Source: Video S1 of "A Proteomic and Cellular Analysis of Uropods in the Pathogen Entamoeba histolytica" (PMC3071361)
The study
The authors work on the uropod, the rear pole of a polarised cell, in the amoebic parasite Entamoeba histolytica. They expose trophozoites to ligands that bind surface receptors, follow the cells by microscopy, and analyse the proteins involved.

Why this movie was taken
It is the live-imaging part of the basic description of how the cells respond to the lectin concanavalin A (Con A). Wild-type trophozoites (HM1:IMSS strain, about 20-30 µm across) sit in PBS on glass-bottom dishes at 37°C with 5 µg/ml fluorescent Con A (green; Alexa Fluor 488 in the caption). Green shows where the Con A is, both bound to cells and in the medium. Single panel, one focal plane, spinning (Nipkow) disk confocal, 40× objective. Stated acquisition is 10 images per second; whether the file's 73 frames keep that spacing is unsure. No clock or scale bar is visible in the frames supplied.

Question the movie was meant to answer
How is Con A distributed on and around living trophozoites over time, and does cell shape change?

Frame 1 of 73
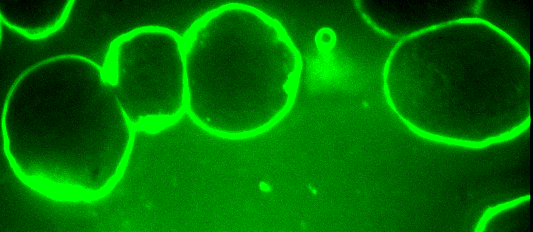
Entamoeba histolytica trophozoites crawl by actin-myosin contraction and cytoplasmic flow, and their plasma membrane carries mannose-rich glycoproteins. Con A binds these sugars and, being multivalent, crosslinks their carriers. In earlier work on this amoeba, crosslinked receptors were swept rearward by the actomyosin cortex into a cap at the uropod, which can be shed. The experiment asks whether Con A stays spread over the membrane or gathers at a pole, and whether the cell changes shape as it does.

Con A has already bound the trophozoites, since a continuous rim outlines most of each cell, while the cytoplasm is darker than the ligand-filled medium. So the membrane excludes the lectin and little has been internalised, apart from a rare spot just inside one rim. Binding is already uneven: one cell of the touching trio carries a broad, thick deposit at one pole, and its smaller neighbour has two thick patches, with thin label where it presses against the others. These are probably early caps, though folded membrane or trapped ligand could look similar, and saturation hides how much they hold. The cells are mostly rounded, with no clear leading pseudopod, so front and rear cannot yet be assigned. The small ring and specks outside may be shed membrane or lectin aggregates.

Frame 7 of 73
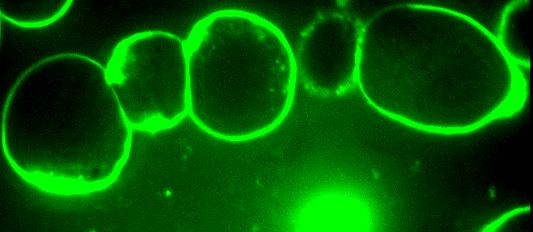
The large trophozoite apart from the trio now looks polarised, with Con A gathered at its trailing pole. The cell shifts steadily toward the trio while those cells stay put, bringing into view a broad, thick deposit on the side it leaves, while its leading face keeps a thin rim. That fits a uropod cap. The cap was at least partly outside the field before, so its assembly was not seen. Taking the cells as about 25 µm across, its front advances nearly 1 µm per frame. Trophozoites elsewhere crawl at about 0.3-1 µm/s (PMC9122207, PMC6117912), so the frames are probably at least a second apart.

Free Con A dims by about 40% while the rims stay strong. Binding to cells, dilution or bleaching could explain that. A very bright, unfocused body appears at the field's edge, perhaps a heavily labelled cell or aggregate.

The round trio cell loses its ragged lateral deposit as dots appear just inside that rim, while its patch beside the smaller cell thickens. Folded membrane is being reorganised or Con A is entering vesicles; one plane cannot decide. The other trio deposits persist. Between the round cell and the large one, a beaded ring widens into focus, probably another cell or protrusion entering the plane.

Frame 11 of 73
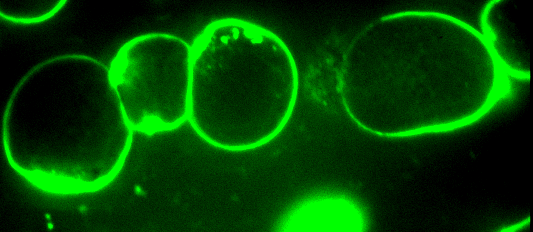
The large trophozoite is separating its surface into a Con A-poor front and a Con A-rich rear. As it advances toward the trio, its leading rim fades to a broken trace while both flanks and the trailing cap stay thick, with fairly abrupt boundaries between the two. Rearward sweeping of crosslinked glycoproteins could do this, or unlabelled membrane added at the front. A neighbour touching the cap moves along with it, so some of that label may be trapped between two membranes, and drift is not excluded.

The beaded ring ahead shrinks and collapses into scattered dots against this front, as a dome leaving the plane would; it was probably a protrusion of this cell, its Con A in clusters.

The round trio cell loses its dots on one side, while those beneath its label-rich upper pole become curved profiles, then bright blobs: infolded membrane or vesicles. It shifts slightly away from that pole, which may therefore be its rear. The other trio caps hold.

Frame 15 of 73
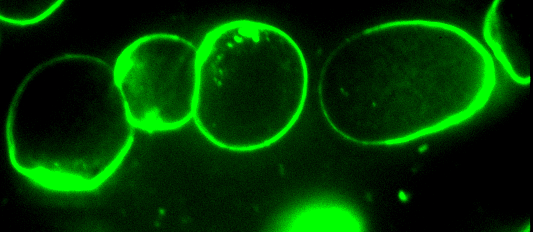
The large trophozoite keeps its Con A cap as it crawls, so the label is anchored to its own rear membrane. Its front advances further than its rear, stretching the cell slightly, and the leading face stays nearly bare. By the end its rear separates from the neighbour while a thick, continuous crescent stays behind on the cell; only the extra wedge at their junction is lost, so trapped label explained just that part. The trio shifts slightly the opposite way, which argues against uniform drift. Rearward cortical pulling, with Con A-poor membrane at the front, probably maintains this polarity. The dots ahead of the front disappear.

In the round trio cell, the blobs merge with a growing clump at the upper pole, while finer dots resolve into a row deeper inside, consistent with vesicles or deep infoldings. This cell now moves sideways, weakening my suggestion that this pole is its rear. The large trio cell's capped side becomes angular, perhaps from local cortical tension, and its cap persists.

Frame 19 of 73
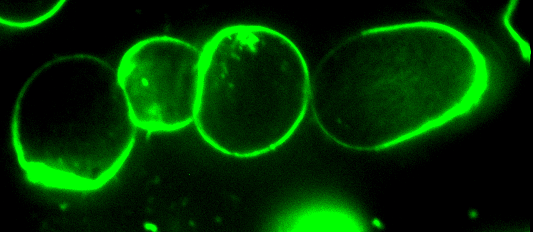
The large trophozoite keeps crawling as a polarised cell, and its Con A-poor front now meets the round trio cell without visibly denting it. Front and rear advance by similar amounts, so the stretching has paused. The label's forward edge, a sharp step on the upper flank, creeps ahead by only about a third as much as the front, while the lower edge hardly moves over the dish. The cell thus advances past its labelled margin as its rear closes up behind it. That suggests crosslinked glycoproteins held back by the rear cortex or by adhesion, with Con A-poor membrane extending ahead. The former neighbour bends its margin and withdraws, leaving the cap intact.

The large trio cell narrows slightly and its cap grows flatter and more sharply cornered, probably through cortical contraction there.

In the small trio cell, the lower patch thins, a small spur appears outside it, and a bright spot emerges inside. Folds may be unfolding, or label entering vesicles; one plane cannot decide. This patch is therefore less stable than I said. The round cell's clump loosens into an irregular cluster without clearly being shed.

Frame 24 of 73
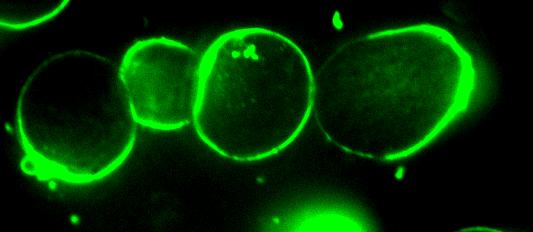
The large trophozoite's front has stalled against the round trio cell while its rear keeps moving forward, so the cell shortens and broadens. Its Con A cap becomes blunter, and its edges slip slightly rearward on both flanks. The labelled membrane therefore occupies less of the cell's length, which fits continued contraction of the rear cortex, though rounding alone could contribute. Sparse beads now mark the lower front, so this membrane is Con A-poor rather than bare.

The large trio cell pushes out a small, hollow, labelled ring at one corner of its cap. It looks like a membrane bleb or vesicle, perhaps an early step in shedding, but it stays attached. At the end a small labelled bead also touches the cap's outer face. The cap loses its flat, angular outline and the cell shifts slightly away from it, supporting a uropod identity; the flattening I described was transient.

In the round cell, the clump resolves into compact blobs clear of the rim, favouring internalised vesicles, although deep folds remain possible. The small cell's bright spot and spur disappear, perhaps by leaving the plane. Free Con A is now almost undetectable around the trio, while the caps remain strongly labelled.

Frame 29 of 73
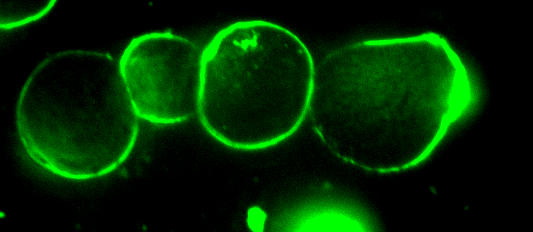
The large trophozoite has stopped advancing and is gathering its Con A cap more tightly. Its rear barely moves, but the flanks of the cap straighten and the label thickens into a central wedge that gives the rear a blunt point. The lower flank bulges outward, and thick label there gives way to beads farther back, while the upper edge creeps slightly forward. Cortical actomyosin is probably drawing crosslinked glycoproteins rearward, with Con A-poor membrane expanding ahead.

The large trio cell's hollow ring blurs and vanishes, then its cap thins to a rim with a doubled inner contour. The bead that touched this cap is followed by a free, lobed body beside it, which moves away. This could be a shed fragment, but similar bodies drift through the medium, so its origin is uncertain. Haze near that pole suggests that most of the label moved out of plane. The small cell's lower patch fades to an ordinary rim too, while the crawling cell's cap stays strong; a tilt or a changing section through these two cells explains that better than general bleaching.

The round cell's thick lateral label shrinks toward its upper shoulder. Its internal blobs become an irregular, connected tangle, so clustered vesicles, tubules or deep folds are all plausible, weakening my preference for separate vesicles.

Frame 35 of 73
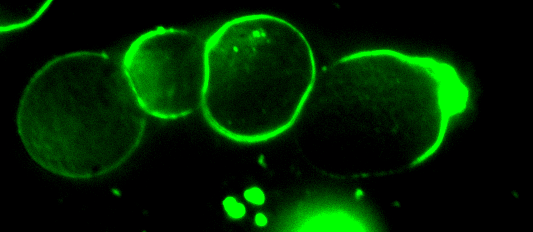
The large trophozoite is compacting its Con A cap into a protruding uropod. At first, label thickens at the cap's upper corner, beside the rear wedge. Late in the interval, the two masses appear as one blunt knob, with a shallow concavity where the upper flank joins it. Label on the lower flank clears rearward, leaving only faint beads on the expanding front. Actomyosin is probably drawing crosslinked glycoproteins together. The last step is abrupt, and this cell's internal haze drops with it, but the trio cells change no more than usual; the crawling cell itself has therefore probably moved or tilted, rather than the focus or timing jumping. The upper edge instead creeps forward, so clearance is not symmetrical. A faint, porous body comes into view against the cap's corner and vanishes in that same step. It could be a membrane sheet belonging to this rear or a separate fragment; no shedding is seen.

The round cell flattens where this front pushes past and becomes concave beside the small cell, so it is now deformed by contact. Its internal tangle separates into dots, again favouring vesicles. The large trio cell's remaining thick label fades to a thin rim as haze fills its profile, consistent with a changing section rather than demonstrated loss.

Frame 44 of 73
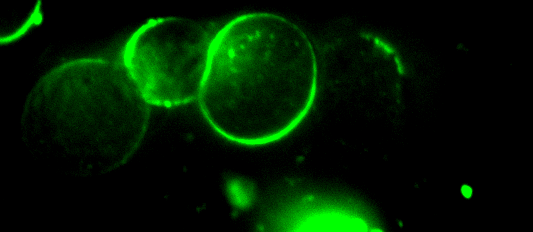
The large trophozoite's uropod leaves the optical section, so the fate of its Con A cap cannot be followed. The knob first blurs and narrows to a soft point, then gives way to diffuse haze in the same place, leaving a smooth, thinner crescent on a smaller profile. Blurring before disappearance fits a cap moving above or below the plane better than sudden loss of label. The haze then fades while the crescent shortens from its lower end and breaks into short segments. The trio shows no matching jump during the first steps, so the cell itself is probably lifting, tilting or turning rather than the focus drifting. Shedding is possible, but no detached cap is seen.

As that cell leaves the section, the round cell's flattened side rounds out again, suggesting its cortex recovers elastically once contact pressure drops. Its internal dots spread from the upper pole into a scattered group deeper in the cytoplasm, which strengthens the case for moving endocytic vesicles over fixed folds, though sectioning contributes.

The cell at the field's corner draws its labelled margin into a bright, pointed knob as it withdraws, possibly another small cap.

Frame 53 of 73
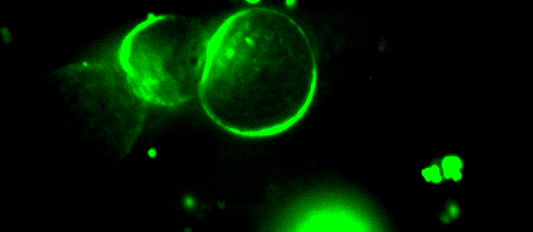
The trophozoites keep Con A in restricted surface domains, although the section now cuts them differently. The crawling cell's last crescent shrinks to a small patch and then disappears in steps, so it has left the plane and its uropod cannot be followed further.

The small trio cell keeps its thick outer cap, while its lower rim gives way to a streaky, labelled sheet. The plane probably grazes this cell's surface there, showing wrinkled membrane face-on, although infolding could look similar. The large trio cell fades and loses its lower outline, which also fits a changing section.

The round cell stays in focus with the same two label-rich regions, one beside the small cell and one on its lower side. Its internal spots shift and reduce to a few near the first region, consistent with moving vesicles.

Bright, lobed clumps sharpen in place from haze in the medium. They could be shed caps or lectin aggregates, but no cell is seen releasing them.

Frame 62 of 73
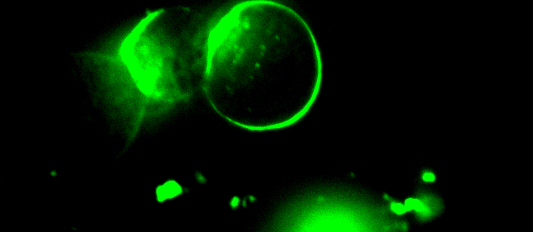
The small trio cell is concentrating its Con A into one angular band. The streaky sheet on its lower surface brightens and condenses, mostly in the later part of the interval, until it joins the outer cap, whose round contour straightens into a corner against the large trio cell. Cortical contraction could be drawing crosslinked membrane together there, though a section grazing deeper into the fold would look similar. The large cell's hazy label also intensifies beside this contact, and its faint margins straighten into ridges running away from it, perhaps membrane under tension.

The round cell thickens its patch near the small cell and extends it toward the upper pole, while label on its lower side thins and the opposite flank becomes more evenly labelled. Bright clumps rest against the outer margin near that pole for several frames and then leave, so some label there could have come from outside; the patch keeps growing after they go. Fine spots multiply and scatter inward from it, consistent with continued endocytosis there.

The lobed clumps in the medium shift, change outline and blur away while the cells barely move, so they are loose; their origin remains unknown.

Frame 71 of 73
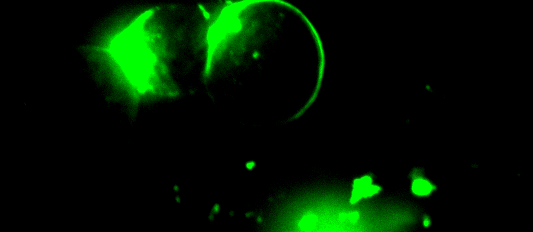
The round trio cell now resembles a capped cell, with Con A concentrated at its upper pole beside the small cell. Label on its lower rim fades steadily until that margin is almost invisible and the opposite flank thins, while the polar patch thickens into a wedge bulging inward. The profile's radius shrinks by only about 2%, so a simple change of section explains this poorly, although a tilt of the cell could contribute; cortical actomyosin is probably drawing crosslinked glycoproteins to one pole. Saturation prevents measuring that transfer. This supersedes the more even labelling I described on that flank. The scattered internal spots dwindle, and two neighbouring ones come together as one prominent spot, through fusion, overlap or movement out of plane.

The small cell's band condenses early into a solid mass with drawn-out corners, consistent with continued contraction. The large cell's lower ridge then shortens and its haze recedes, by retraction or loss of focus.

Loose clumps tumble past, one briefly a hollow C like curled membrane. A bright, round-headed rod enters from outside the field and approaches the round cell's cap, stopping just short of it, so it is not seen being shed from that cap.

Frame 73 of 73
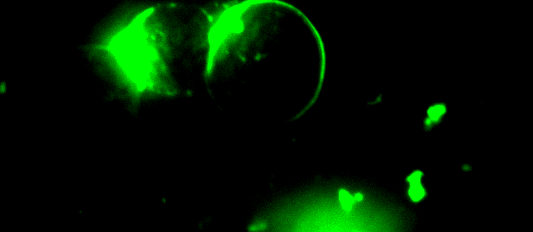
The trophozoites end the movie holding their Con A in caps. The round cell's polar wedge and the small cell's solid band barely change over these last frames, while the round cell's lower margin remains almost unlabelled. Crosslinked glycoproteins are therefore retained at one pole rather than spreading back, probably by attachment to the actomyosin cortex, although this interval is too short to test how stable that is.

Inside the round cell, the prominent spot dims, shifts slightly and shows a side lobe again, as a short streak comes into view between it and the cap. Small endocytic vesicles or tubules touching and moving through the plane explain this better than the fusion I suggested earlier.

The rod beside that cap comes almost into contact with its outer margin as its tail thins, so labelled material may be sticking to the cap from outside; attachment is not proven. Loose clumps change outline from frame to frame while the cells stay still, as tumbling aggregates or membrane fragments would. The broad haze beneath some of them, present since early in the movie, probably comes from a heavily labelled cell or cap out of focus. No whole cap is seen detaching from a cell, so capping is supported here but shedding is not demonstrated.

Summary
*Entamoeba histolytica* trophozoites present mannose-rich membrane glycoproteins that multivalent Con A crosslinks. Earlier work describes actin-dependent movement of Con A into a posterior cap, which can be released (PMC3773945). Times are frame numbers. The crawling cell's front covers about 1 µm per frame, if cells are 25 µm across, so 10 images per second would mean about 10 µm/s, against 0.3-1 µm/s elsewhere (PMC9122207, PMC6117912).

At frame 1, Con A outlines most cells, already with thick deposits on two of the touching trio. By frame 15, the large crawling trophozoite has a nearly bare front and a Con A crescent covering its rear and flanks. It stalls against the round cell around frame 19, shortens by 24, and from 29 to 35 its cap tightens into a protruding knob, probably by cortical contraction. The knob blurs out of the section by 37 without a matching jump in the trio; the last crescent is gone by about 51.

The round cell keeps its label-rich shoulder but reorganises folds or vesicles beneath its membrane from frame 7 to 53. From 62 to 71, its cap thickens while its lower margin loses label. The small cell condenses its label into a solid mass, and both caps persist at frame 73.

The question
Partly answered. Con A starts as a mostly continuous but uneven rim and becomes concentrated in polar caps, with some label inside cells (frames 1, 15, 29 and 73). Con A in the medium near the trio falls steadily, to about a quarter of its displayed brightness by frame 15 and to none by 27; binding, bleaching, dilution or display scaling could explain that. Loose labelled clumps remain outside.

Shape changes: the crawling cell elongates (11–15), shortens against its neighbour (19–24) and forms a knob-like rear (29–35); the round cell is dented by contact, then recovers (31–44). Uncertain timing, saturation, a changing section and no untreated control prevent measuring rates or attributing the shape changes to Con A. Shedding is not shown: a small body leaves the side of the large trio cell's cap at 24–26, but similar bodies drift past, and a rod near the round cell's cap arrives from outside (67–73).

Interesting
First, Con A-poor membrane meets labelled membrane at an abrupt step on the crawling cell (11–24). While front and rear each advance about 7 µm, the upper label edge advances only 2-3 µm and the lower edge does not advance. The cell therefore moves past its labelled margin, which could mark a cortical boundary, adhesion or newly added membrane ahead. The lag is clear; its cause is uncertain. Imaging F-actin, myosin II and a lipid dye, with and without myosin inhibition, would separate these.

Second, internal spots in the round cell lie mostly beneath label-rich membrane (15, 29, 53), so capping and uptake may be spatially coupled. I am moderately confident some are vesicles, though deep folds remain possible. Fast z-stacks, a fluid-phase tracer and quenching of surface label would test this.

Third, neighbours cap at different times, and the round cell's late cap lies beside the small cell (62–73). Contact might orient capping, or differences in receptor load or cortical state might set its timing; clumps resting on that margin (52–59) might also add label. Confidence in a contact effect is low, with so few cells and a moving section. Comparing isolated and paired cells in 3D, with Con A added at a known time, would test it.

